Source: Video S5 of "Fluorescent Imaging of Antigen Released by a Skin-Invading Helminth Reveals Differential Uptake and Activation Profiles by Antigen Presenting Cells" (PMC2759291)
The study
The authors label live infectious larvae (cercariae, which have a head and a tail) of the parasitic worm Schistosoma mansoni with a fluorescent tracer. They use it to follow the parasites and their excretory/secretory material in skin, and to ask which host immune cells take that material up.

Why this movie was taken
It covers the early period of infection, in a companion to a longer 120-min movie. A labelled cercaria is filmed at the ear skin (pinna) of a C57BL/6 mouse by time-lapse confocal microscopy. Green is CFDA-SE, a dye that becomes fluorescent when cleaved by esterases and binds amines on proteins. The parasite was kept in focus by hand and the pinhole could be wide, so brightness may partly reflect optics. Single panel; the caption gives 60 min in total. The file has 15 frames, with no printed clock or scale bar; the exact frame interval is not stated.

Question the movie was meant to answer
How do the larva and its green label behave at the skin during the first hour, and where is the label found over time?

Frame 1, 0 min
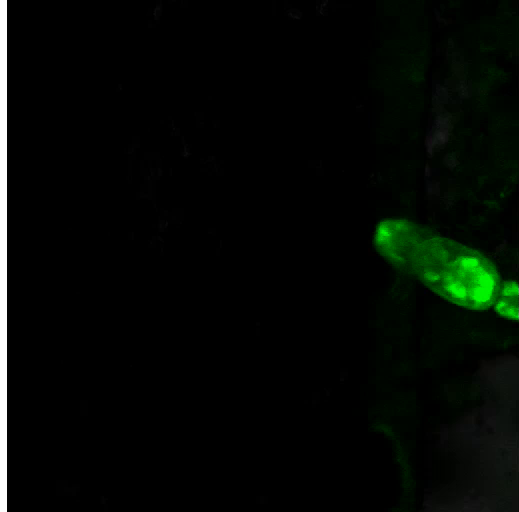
The cercaria is a non-feeding larva with one task: getting through skin before its stored energy runs out. Its head carries an anterior oral organ, where the gland ducts open, and large acetabular glands further back, whose proteases and mucus are known from other work to help it adhere and loosen the epidermis. The muscular tail drives swimming and is normally shed around entry, as the larva becomes a schistosomulum. CFDA-SE is cleaved by esterases and then binds proteins, so label outside the body later could mark released parasite protein, and the experiment asks where that material goes and, across the study, which host cells take it up.

Here the larva is still a cercaria: the tail base remains joined to the head at a narrow neck. Labelled protein is concentrated in bright lobes in the rear half of the head, probably the acetabular glands still holding much of their contents, although other protein- or esterase-rich tissue could look similar. A smaller bright patch at the front tip fits the oral organ and duct openings. No distinct trail or deposit surrounds the larva; the faint signal nearby could be skin autofluorescence or stray dye. One optical view cannot show whether the head has entered the skin.

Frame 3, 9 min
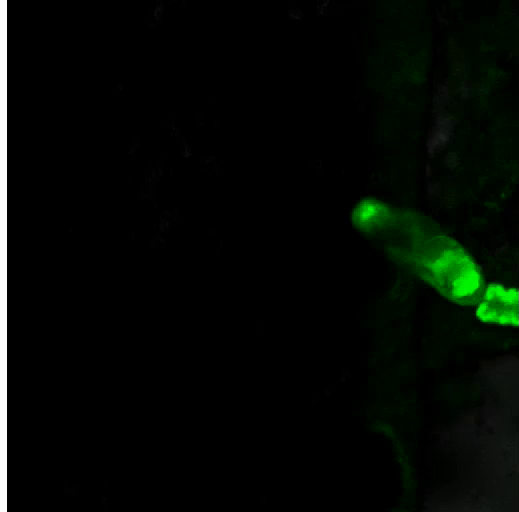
The cercaria is advancing head-first, probably through an opening in the skin. Its front reaches forward over the first few minutes while its rear barely moves; then the whole head shifts and the attached tail follows. This extend-then-follow sequence fits body-wall muscles lengthening the head before drawing up the rear, as known crawling and penetrating larvae do, although tail thrust could contribute.

The curved edge across mid-head stays in place against the skin as the body slides past it, leaving less of the head behind it. The part ahead is dim and blurred, the part behind is sharp. That suggests an entry margin with the front already deeper, though a contraction in the body wall could look similar.

The presumed acetabular lobes now look more compact, which may reflect squeezing, partial emptying or a focus change. No discrete trail follows the larva, but the diffuse signal in the skin strip it crosses has risen by about a third, both above and below the larva. That could be soluble label spreading, or a drift in focus or detection; it does not demonstrate gland secretion.

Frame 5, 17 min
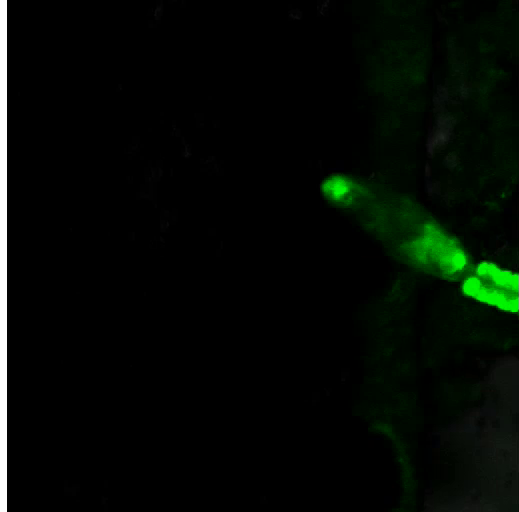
The larva is completing another cycle of its crawl. Over the first half of the interval the front reaches forward while the rear and tail base stay almost still, so the head becomes long and thin. The rear is then drawn up faster than the tip advances, and the head shortens slightly. Repeating this sequence strengthens the case for body-wall muscles driving the advance. The tail moves up behind the head, so it is probably still attached, although the neck is now faint.

The suspected entry margin holds its place and then disappears, leaving the rear of the head as blurred as the front beside a crisp, bright tail. Most of the head may now lie deeper than the tail, but refocusing could also erase the line, so full entry is unproven.

The presumed acetabular lobes look dimmer and more diffuse, apart from a compact spot at the rear. Partial emptying is possible, but blur would do the same. No discrete deposit lies beside the larva, yet the skin strip brightens by roughly another third while its fine texture stays in place. A slow change in the skin's own signal is therefore under way, its source still unknown.

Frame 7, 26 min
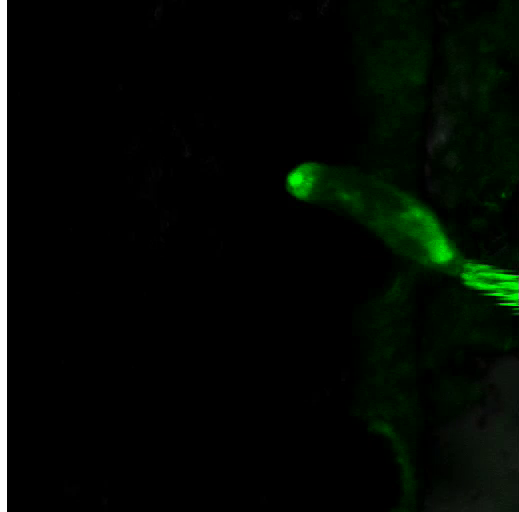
The larva keeps advancing, and its tail is now beating. First the whole head moves forward with the attached tail; then the rear nearly stops while the front reaches on, leaving the head longer and bent. This is the extension half of the crawl again, so body-wall muscles probably still drive the advance. The head stays sharp enough to trace while the tail breaks into offset streaks, because the tail moves faster than the scan draws it. A head held steady by its surroundings and a tail free to swing fits partial entry, but does not prove it. The tapered neck still reaches the tail, so shedding has not happened.

The label in the presumed acetabular glands narrows to a band along the outer side of the bend, and a faint spot appears farther forward. The spot may be part of a gland duct. In this study's labelling movie the ducts already glow in an intact cercaria, so rotation or focus can reveal one without any new secretion entering it. No labelled trail leaves the larva, though the diffuse skin signal continues its slow rise.

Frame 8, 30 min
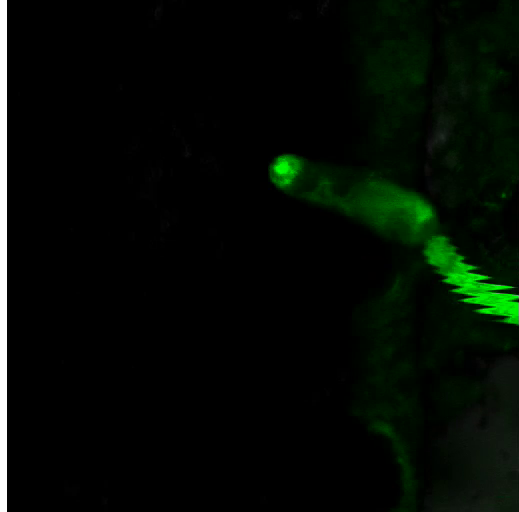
The larva is drawing up its rear, the phase that follows the reach seen before. The rear of the head moves forward nearly twice as far as the tip, so the head becomes shorter and its hind part thicker and more rounded. Longitudinal muscles in the body wall are probably contracting while the front holds its grip.

The tail keeps beating and has come forward with the head. Its zigzag outline is small at the base and widens farther back, as expected of a rhythmically swinging tail held at its base. The tail now meets the head at an angle, and the junction is a dim, pinched gap between two blunt ends. The neck may be bending or weakening before shedding, but separation is not shown.

The presumed acetabular label is weaker and more diffuse, about half its starting brightness, with faint strands running forward through the forebody. These are probably the gland ducts. Because ducts take up the dye before penetration, their coming into view does not by itself show secretion moving forward; contraction, rotation or focus could also redistribute the signal. No discrete deposit appears outside the larva, while the skin strip is slightly brighter again.

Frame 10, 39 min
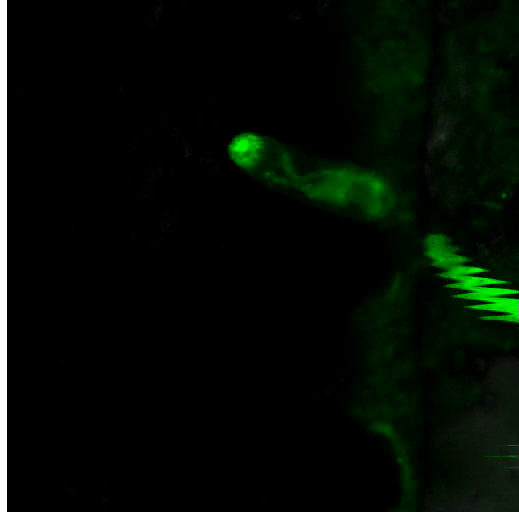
The larva has very probably shed its tail. In each half of the interval the head moves forward by a similar amount with little change in length, while the tail base stays where it was, so the narrow gap widens steadily. Earlier the tail followed every advance. The tail base has come to rest close to where the suspected entry margin lay, as expected if the tail is left at the entry hole while the head goes on. An unlabelled thread could still join them, but the head now moves without tail thrust, and slightly faster than before, which favours body-wall muscles as its drive. The stranded tail keeps beating on its own muscle.

In the forebody, the faint strands sharpen into two wavy tracts running from the presumed acetabular glands toward the oral organ, and the body narrows to a waist where they converge. Their course supports gland ducts carrying label, although better focus helps reveal them. The rear label now surrounds a dark hollow, probably the ventral sucker, since the acetabular glands wrap around it, though a partly emptied gland region is possible. A dim patch just behind the head could be torn neck tissue, skin, out-of-focus body or released material. The skin strip brightens by about a fifth along its length rather than around the larva, so local secretion remains unproven.

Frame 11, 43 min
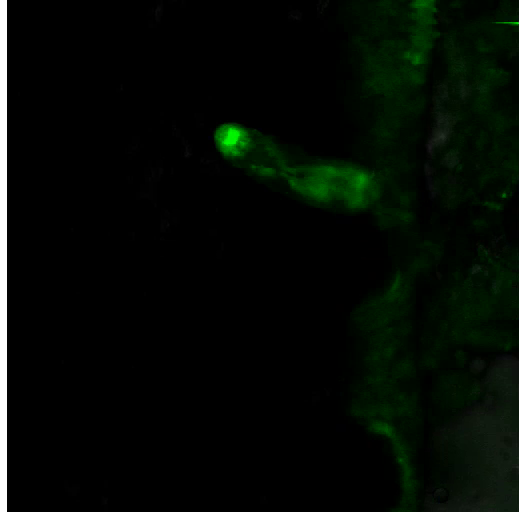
The larva is now moving without its tail, which settles the likely shedding reported earlier. The tail has gone from behind the head, and a dimmer, stepped, tail-like fragment lies some distance to one side. This is probably the same tail, still beating and carried off by its own muscle, though its path was not captured and it could be another larva's. The head moves on by about a tenth of its length, tip and rear nearly equally, so body-wall muscles alone are enough to drive it. The forebody waist moves forward with the body instead of staying at one place in the skin. That fits local circular-muscle contraction better than a fixed tight passage.

The dim patch behind the head stays put as the body pulls away, and more of it is uncovered. That argues against body tissue and leaves deposited material, neck remnant or skin that was hidden beneath the larva. The oral organ keeps about the same brightness, so secretion gathering at the duct openings is not shown. The presumed gland region remains labelled, so it has not fully emptied.

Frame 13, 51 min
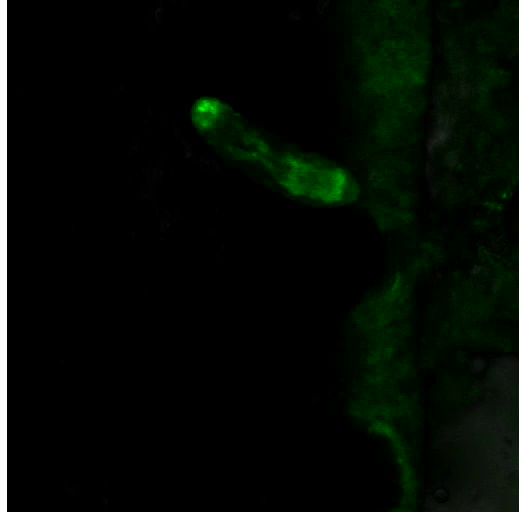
The tailless larva keeps crawling on body-wall muscle alone. At first the tip and rear advance about equally; then the rear nearly halts while the front reaches on, lengthening the body slightly, so the extension phase seen before tail loss persists. The body also swings about ten degrees onto a new heading. The forebody waist persists where the duct-like tracts converge, and it travels forward with the larva. It is therefore a feature of the body, perhaps sustained circular-muscle contraction, rather than a fixed tight passage. The tail-like fragment has left the view.

The compact oral-organ spot breaks into dimmer grains by the end, which could mean discharge. However, no labelled plume appears ahead. The presumed gland region sharpens and the skin strip jumps in brightness over the same few minutes, so a shift in focus is more likely. The two duct-like tracts still run forward, and much label remains inside.

The patch behind the larva stays put and now looks continuous with the strip of skin, making it more likely skin than a discrete deposit. The strip itself has brightened by about a quarter to a third in this interval. Stable autofluorescence under unchanged focus and settings would not do that. Spreading label or changed optics could, so secretion and depth in the skin remain unproven.

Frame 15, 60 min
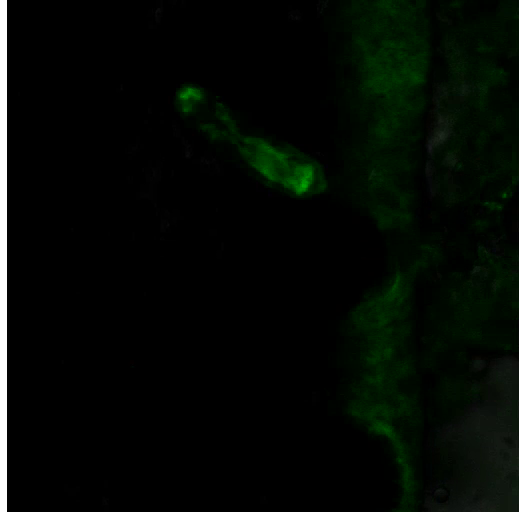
The larva draws up its rear and then moves on as a unit. In the first half of the interval its rear advances about three times as far as its tip, shortening the body by roughly a tenth; tip and rear then both move on. This is the contraction that follows the previous reach, so the crawl cycle persists after tail loss, probably through alternating longitudinal and circular body-wall muscles.

The duct-like tracts converge just ahead of the presumed acetabular region, as expected where the duct bundles join in front of the ventral sucker (in a related schistosome, PMC3171358). By the end, label in the oral organ and forebody is much dimmer, while the strip of skin keeps its brightness, so a general drop in illumination is unlikely. Secretion, bleaching or a shift out of the focal plane could each explain it.

The gap opening behind the larva contains no visible labelled trail. The skin strip, which had brightened steadily until now, has levelled off, so its signal does not rise as the oral organ dims, as nearby release might be expected to produce. Through this hour the strongest label stays within the parasite, including its shed tail. Whether the skin's diffuse rise is released label remains unresolved, and host-cell uptake and depth in the skin remain unshown.

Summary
The larva advances at the skin by crawling on its body-wall muscles, probably helped, as known from other work, by gland secretions that loosen tissue. At 0 min it was a whole cercaria, with labelled protein concentrated in presumed acetabular glands and the oral organ. It repeatedly lengthened its front, then drew up its rear, from the first minutes to 60 min. The tail followed until about 30 min, beating from about 26 min. A gap was visible by 34 min and widened by 39 min while the tail base stayed close to the suspected entry margin; by 43 min the tail had gone from behind the head. A tail-like fragment nearby was probably the same tail. The larva covered roughly one and a half body lengths in the hour. The presumed glands fell to about half their brightness by 30 min and then stayed nearly level, while duct-like tracts came into view from 26–39 min. The skin strip brightened gradually from the start to about 51 min. Partial emptying could explain the gland dimming, but so could greater depth, rotation or focus. Entry is likely, though depth was never measured.

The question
This movie answers partly. The larva's behaviour is clear: head-first crawling (0–60 min) and tail loss (between 30 and 43 min). The label's place inside the body is also clear: presumed glands, oral organ, tail, and later duct-like tracts. Release is not resolved. No discrete trail or plume follows the larva, even in the gap behind it at 60 min. However, the diffuse signal in the adjacent skin strip rises smoothly, roughly three- to fourfold on the display by 51 min, and its bright zone widens by about a tenth of a body length before levelling off. Skin on the far side of the strip's dark border rises less, peaks near 43–47 min and then falls, so one uniform change in detection cannot explain both. Spread of released label, shed surface material, refocusing or a mixture could. Skin also brightens in the companion 120-min movie, where a ring-shaped labelled remnant stays behind the larva; nothing that discrete is seen here. Host-cell uptake is not shown.

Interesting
1. The crawl outlasts the tail. The mid-body advances at about 0.6 body lengths per half hour before tail loss (0–30 min), 0.9 while the tail is being left behind (30–43 min) and 0.5 afterwards. The tail may contribute little thrust once crawling begins. Moderately sure, from one larva and uncertain intervals. Test: track many larvae, with tails removed early or left on.

2. Presumed gland label halves by 30 min while the attached tail stays bright and the skin brightens, which argues against uniform bleaching. The tracts appearing toward the oral organ are weak evidence for secretion on the move, because the study's labelling movie shows ducts already labelled in an intact cercaria. Low confidence in emptying, because the head may lie deeper. Test: z-stacks with a gland-specific marker and a stable body reference dye, comparing ratios.

3. The skin strip brightens along much of its length, including far from the larva, and stops rising before the oral organ dims most. This suggests soluble label spreading, perhaps shed surface material or leaked dye, or an optical drift, rather than local gland discharge. Low confidence. Test: fixed settings, unlabelled larvae, heat-killed labelled larvae and dye-only skin.

